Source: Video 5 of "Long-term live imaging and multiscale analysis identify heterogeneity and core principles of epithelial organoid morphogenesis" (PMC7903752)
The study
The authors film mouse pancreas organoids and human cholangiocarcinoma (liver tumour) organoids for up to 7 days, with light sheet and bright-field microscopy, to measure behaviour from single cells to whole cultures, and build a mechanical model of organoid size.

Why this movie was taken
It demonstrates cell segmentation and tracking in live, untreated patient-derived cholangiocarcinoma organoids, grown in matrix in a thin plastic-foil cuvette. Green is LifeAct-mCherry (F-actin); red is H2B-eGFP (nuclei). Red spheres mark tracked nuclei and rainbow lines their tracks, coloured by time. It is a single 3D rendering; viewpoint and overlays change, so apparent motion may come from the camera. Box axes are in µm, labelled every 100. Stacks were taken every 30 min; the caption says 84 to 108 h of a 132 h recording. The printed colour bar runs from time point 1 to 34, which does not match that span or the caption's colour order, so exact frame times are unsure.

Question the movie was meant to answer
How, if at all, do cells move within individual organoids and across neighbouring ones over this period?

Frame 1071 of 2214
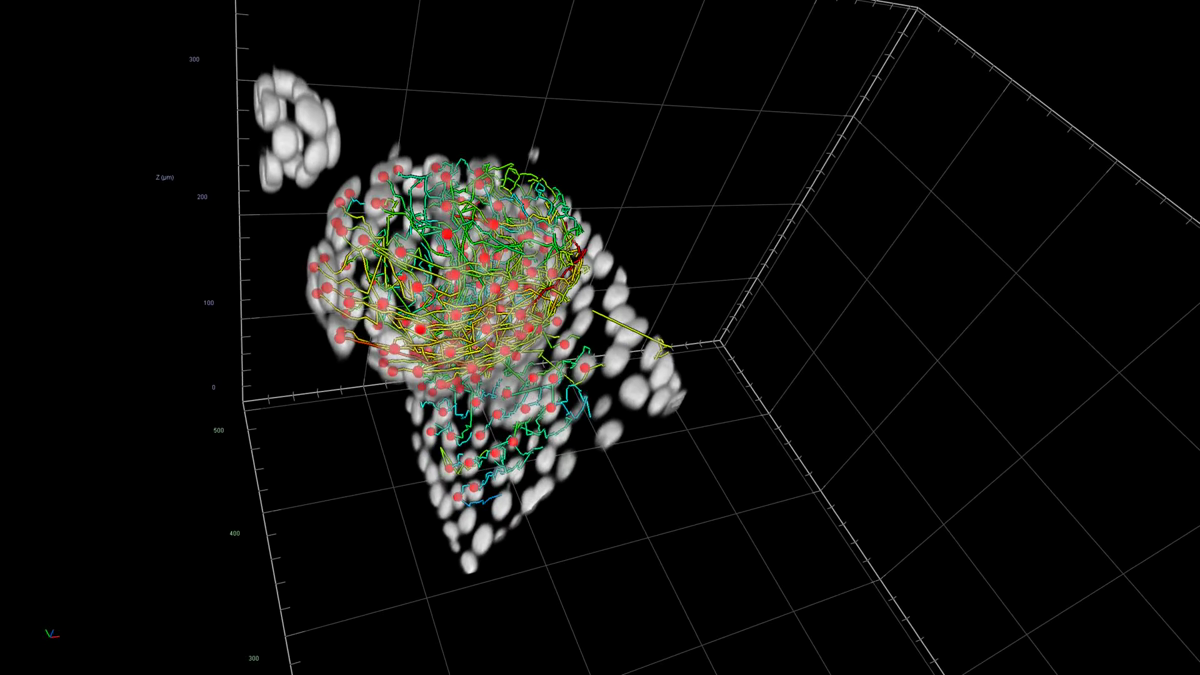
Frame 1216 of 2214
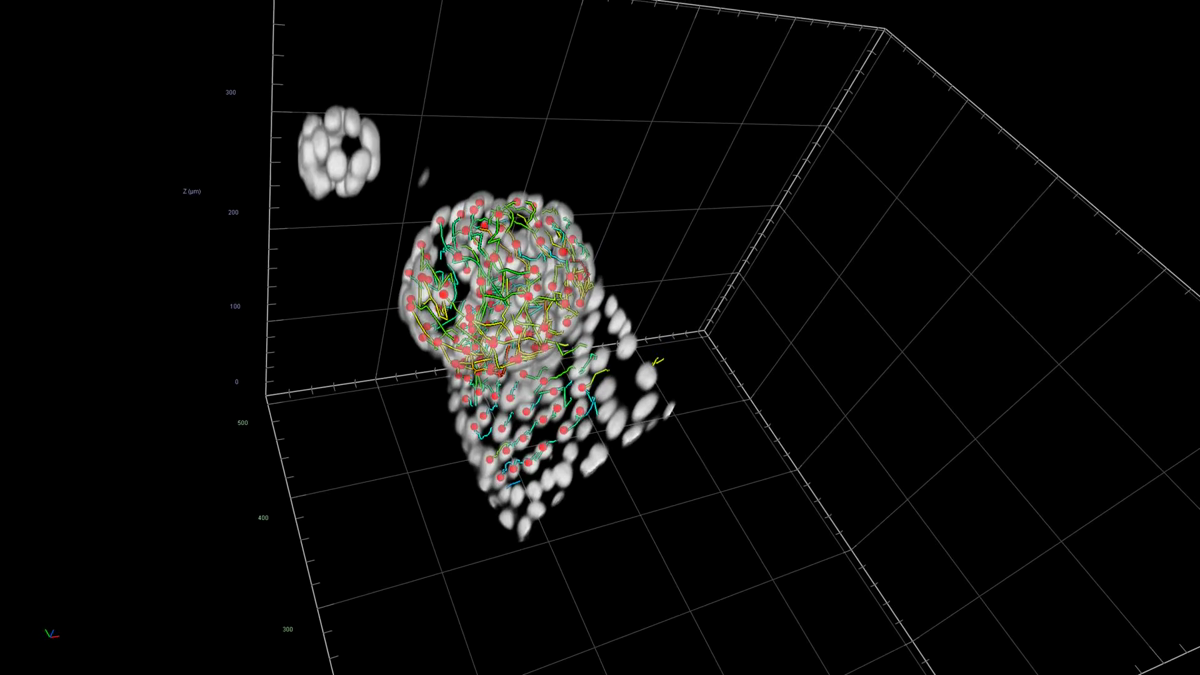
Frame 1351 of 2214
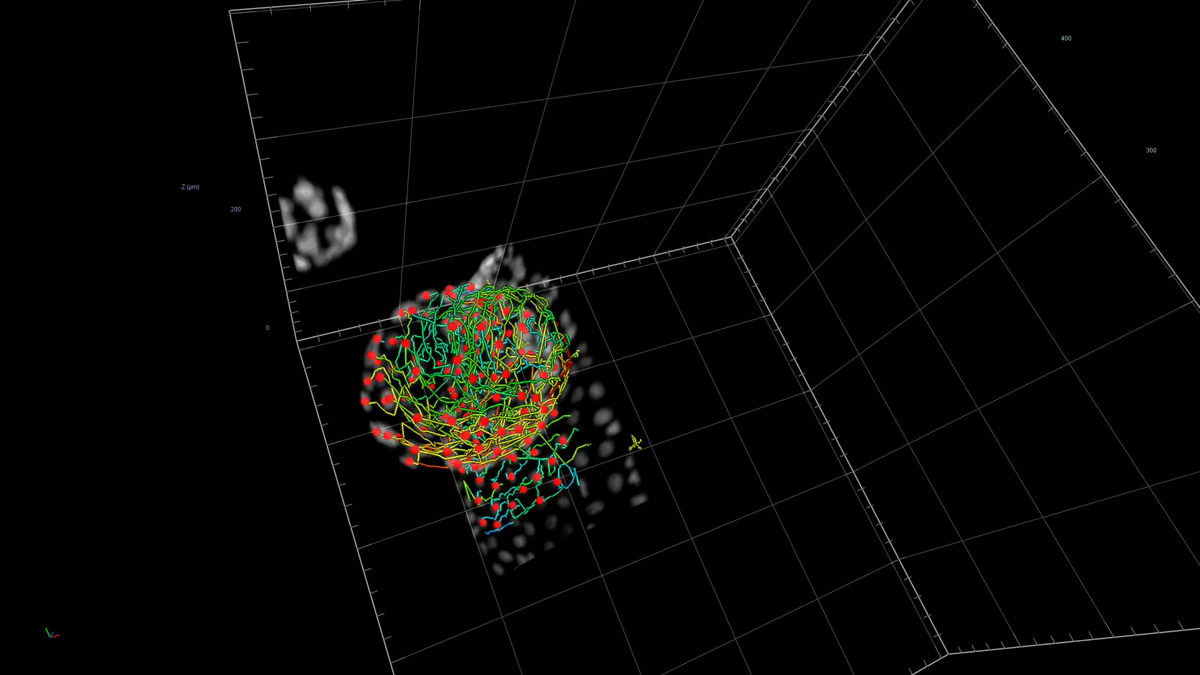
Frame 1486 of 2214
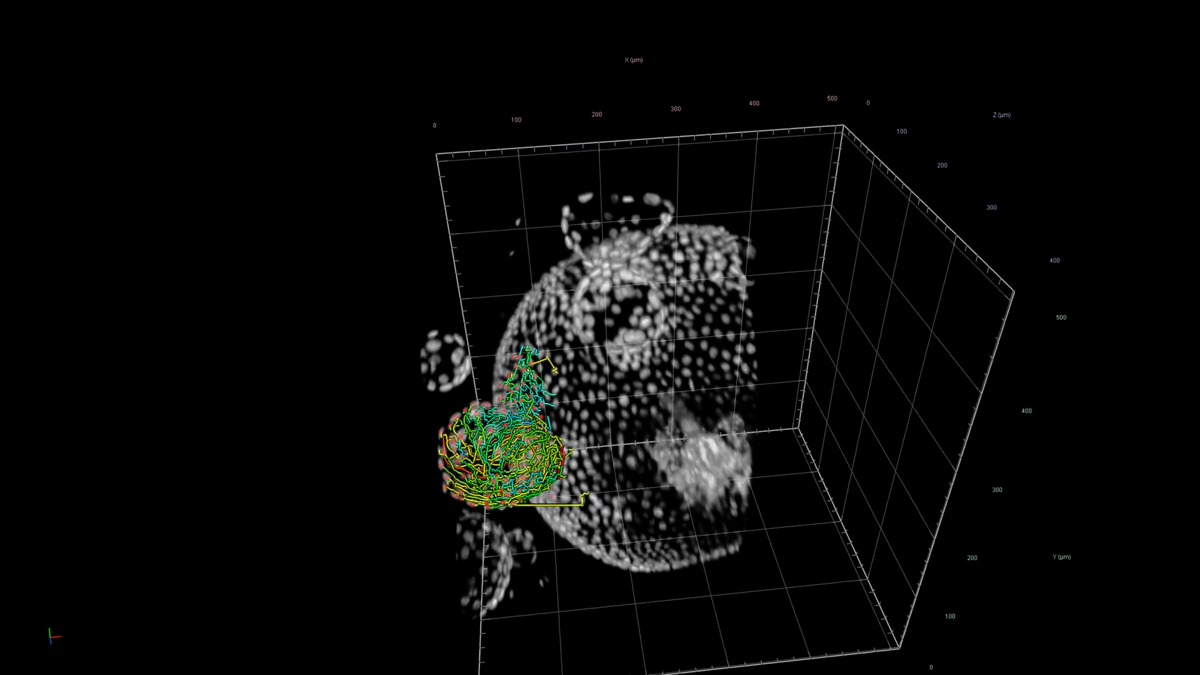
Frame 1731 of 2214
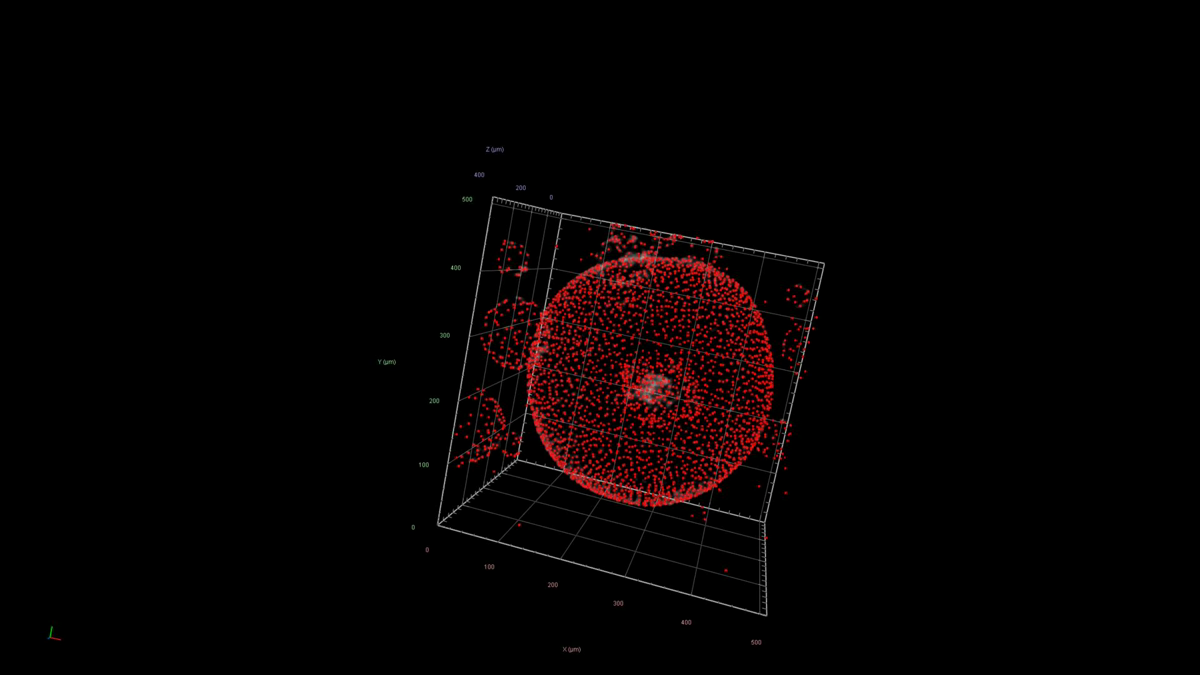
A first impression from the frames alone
A rotating epithelium lies against one that expands without turning. Seen: the neighbour's tracks form a vortex of concentric arcs, while tracks in the adjoining large wall are short and point mainly outward. The arcs are already visible at frame 1811, with the time pointer less than halfway, so rotation is not only a late event. This weakens my earlier idea that it builds up slowly. The neighbour also widens by roughly a quarter to a third while turning. Known: spherical epithelia can rotate collectively. Inference: the two basal surfaces slip past each other, or a matrix layer separates them, and motion state is set per organoid, perhaps by size, curvature or stretch. Rolling driven by the large wall is unlikely because that wall shows no matching tangential motion.

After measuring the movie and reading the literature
Small tumour organoid turns against a non-turning giant
In one pair of touching human bile-duct tumour organoids, the small one turns by about a quarter turn while the much larger one swells without comparable turning; the authors already describe the same kind of contrast between two touching mouse organoids.

This is one pair of organoids in one movie. Slip at the contact, matrix between the two, and the cause of the difference were not tested and cannot be from this rendering.

A small hollow tumour organoid lies against the wall of a much larger one. The first reader saw its nuclei sweep around while the large wall moved outward. That is real. Between frames 1745 and 1893 the camera is fixed, with 34 distinct time points. I re-detected and re-linked the nuclei. With drift and growth removed, the small organoid turns clockwise at about 2.2 degrees per step, against at most 0.16 in randomised data; 91% of 583 limb displacements share the sense, and the total is about 90-97 degrees. Its radius grows by 39% and its centre shifts away from the giant.

The large shell moves radially at 0.64-0.92 px per step with nearly symmetric tangential motion. The reader's refutation test was equal rotation about a hidden axis. A free-axis fit returned 0.30 degrees per step, the same as its null, while injected rotations of 0.5 and above were recovered. Equal turning is excluded. Strictly zero turning is not shown: the line-of-sight component is 0.05-0.07 in most fits, above its null of 0.01, and some sectors drift by 0.35 px per step.

The interpretation is partly supported. The two touching organoids differ in motion, and gearing by the wall is unlikely because matching wall motion is missing. Slip is inferred from a flattened contact, not seen. A passive torque from off-centre pushing remains possible. Size, curvature or stretch as a rule is unsupported: eight other small organoids gave unreliable, mixed values.

Rotation is slower in the last third (about 1.6 degrees per step), but not steadily declining, and only the line-of-sight component is measured, so braking and axis tilt cannot be separated. Spheroid rotation is known to be stochastic.

The source paper already holds the essence. This movie's caption mentions rotation and uni-directional movement; Video 6's caption describes a rotating and a non-rotating mouse organoid in close contact; the Discussion says not all rotate and leaves the reason open. Fig. 2 shows this neighbour. Nearby chicken organoids were also reported to behave differently. What is added is a measured human example, and the note that the largest organoid here shows no comparable rotation although the Results link rotation to larger organoids with small nuclei. It is a modest case of a known kind.

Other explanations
1. Camera or rendering artefact: excluded in the static window. About 1%.
2. Drift plus expansion mistaken for a vortex: excluded by fits removing both. About 2%.
3. Large shell rotates equally about a hidden axis: rejected, with injected rotations recovered. About 3%. Rotation below about 0.3-0.5 deg/step is not excluded.
4. Neighbour geared by tangential wall motion: needs about 1-2 px/step; sectors nearest the contact show at most about 0.3 px/step, possibly contaminated by overlapping neighbour nuclei. About 4%.
5. Passive torque from off-centre pushing by the expanding wall: not excluded; displacement and turning occur together. Against it, about 90 deg of one-sense turning. About 10%.
6. Local wall swirls that cancel in the global fit: sector medians at most 0.35 px/step; small swirls possible.

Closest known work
Nearest: PMC7903752 (source, opened): a touching rotating/non-rotating pair in mouse pancreas organoids, and rotation plus uni-directional movement in this movie. Left as new: measured speeds and the bound on the shell, for 1 human pair with a large size difference.

PMC6514079 (opened passages): chicken intestinal organoids, most rotate; the supplement notes similar organoids close together can behave differently, one rotating and another moving and fusing. No expanding non-rotating giant in the passages read.

PMC10039078 (opened passages): MCF10A spheroids of 15-40 um radius, tracked in 3D, with stochastic global rotation; no contacting partner in the passages read.

PMC12238380 (listing only, not opened): lumen dynamics in MDCK cysts, pancreatic spheres and epiblast.

Wang 2013 (mammary acini) and Sebrell 2018 (gastric organoids): known only through citations in papers opened.

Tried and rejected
- Per-frame circle fits for the neighbour were noisy (radius 26-42 px); replaced by one smooth joint fit.
- Front-face-only fits for the neighbour gave unstable in-plane components, up to 2.5 deg/step with changing sign; not used.
- In-plane rotation of the neighbour: not distinguishable from null, so no full 3D axis.
- Eight other small-organoid regions: w_z from -1.29 to 4.77 deg/step, 6 of 8 above permutation 95%. Regions are clipped, overlapping or few-celled, so no conclusion that the giant is the only non-rotator or that small ones rotate.
- Video 6 rotation: label colours change between sampled frames; not measured.
- Shear at the contact: hidden in the static view; in the clipped views the rotator has long arcs and the wall patch short tracks, but the camera moves.
- Steady slowing: not supported; only the last third is slower.

